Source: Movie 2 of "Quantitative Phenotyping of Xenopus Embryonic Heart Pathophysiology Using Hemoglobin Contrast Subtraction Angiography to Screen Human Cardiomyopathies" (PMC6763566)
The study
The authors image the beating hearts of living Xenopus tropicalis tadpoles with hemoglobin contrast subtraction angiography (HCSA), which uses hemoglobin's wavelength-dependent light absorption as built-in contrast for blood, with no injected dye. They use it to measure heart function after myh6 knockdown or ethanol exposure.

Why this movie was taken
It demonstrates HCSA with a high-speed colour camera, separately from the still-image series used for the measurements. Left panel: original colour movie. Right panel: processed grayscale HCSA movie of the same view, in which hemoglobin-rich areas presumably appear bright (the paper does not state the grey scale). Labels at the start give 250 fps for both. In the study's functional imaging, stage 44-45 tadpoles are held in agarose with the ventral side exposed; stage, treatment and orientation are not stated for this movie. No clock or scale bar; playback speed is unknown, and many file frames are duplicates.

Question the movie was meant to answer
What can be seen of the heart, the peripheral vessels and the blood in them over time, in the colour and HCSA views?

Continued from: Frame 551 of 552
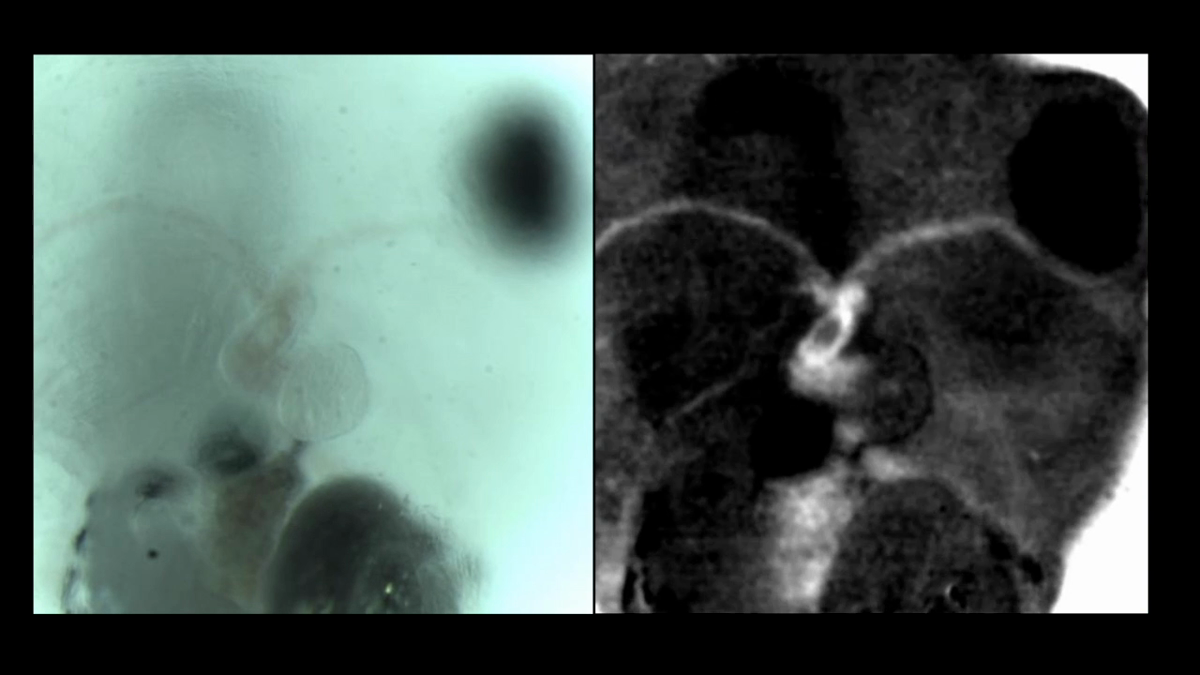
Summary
The tadpole heart collects venous blood upstream, transfers it quickly into a trabeculated ventricle, then ejects it through an outflow tract into paired arterial arches. Six fillings reach their midpoint near frames 23, 113, 203, 293, 383 and 473, so one cycle takes 90 movie frames. If each is one camera frame at the labelled 250 fps, a beat lasts about 0.36 s (167 beats per minute). The heart changes smoothly without clear repeated frames, but the playback speed is not stated.

In each cycle, the nearly empty ventricle waits while blood gathers beside it and at its base. Blood then enters over about 14 frames, probably driven by atrial contraction, and branches between the trabeculae (frames 299, 473). The full ventricle holds this load while the outflow tract narrows and clears. Ejection starts 32–35 frames after inflow begins and fills the outflow tract around a dark core; the free wall empties first and the central strands last. The sixth spans about frames 501–526. During each ejection, the spot at the ventricular base drains as the lower pool fills, probably the sinus venosus refilling an atrium. By frame 551 the heart has returned nearly to its frame 1 state. The arches stay filled throughout.

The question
The movie answers partly. For the heart it is clear: hemoglobin shows the ventricle nearly empty (frames 1, 167, 551), filling (299, 473) and ejecting (241, 329, 507), with the outflow tract clearing and refilling in turn. The colour view adds muscle striations and chamber walls, which persist when blood leaves. HCSA shows blood distribution more distinctly and reveals detail between the trabeculae.

For peripheral vessels it is weaker. HCSA traces both arches, a probable vein beside the liver and a fine vessel on the far side of the heart. Any beat-linked change in the arches is only a few percent, too small to see by eye and not clearly separable from processing effects, so HCSA shows blood there without resolving flow direction, speed or pulse. Individual red cells, valves and the two atria are not resolved.

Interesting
1. The ventricle empties with a modest change in outline: its headward wall draws in by about a tenth of its length, while blood clears from the free wall toward the centre. Trabeculae probably squeeze blood toward the exit. The pattern is secure over six beats; the mechanism is moderately so, because depth is unseen and overlying blood could mimic the order. Light-sheet imaging of labelled myocardium and red cells, with calcium imaging, would test it.

2. Blood repeatedly rings a dark core in the outflow tract, whose wall moves inward and whose blood clears late, after most ventricular filling. The core is probably the spiral valve, which splits the stream in systole and seals against backflow in diastole in Xenopus (PMC5307353). The core is repeatable, but its identity here is inferred. Optical coherence tomography and tracked red cells could resolve structure and flow.

3. Venous blood appears to move in relay: basal spot, faint band outside the ventricular and outflow outlines, lower pool, then ventricle, with the pool refilling while the ventricle ejects. The order is clear; the identities as sinus venosus and atrium are probable, because the chambers overlap. The ventricle stays empty and compact while the pool waits, from prolonged contraction, a closed atrioventricular opening or late atrial contraction. Voltage mapping with side-view imaging of the atria and valves would separate these.

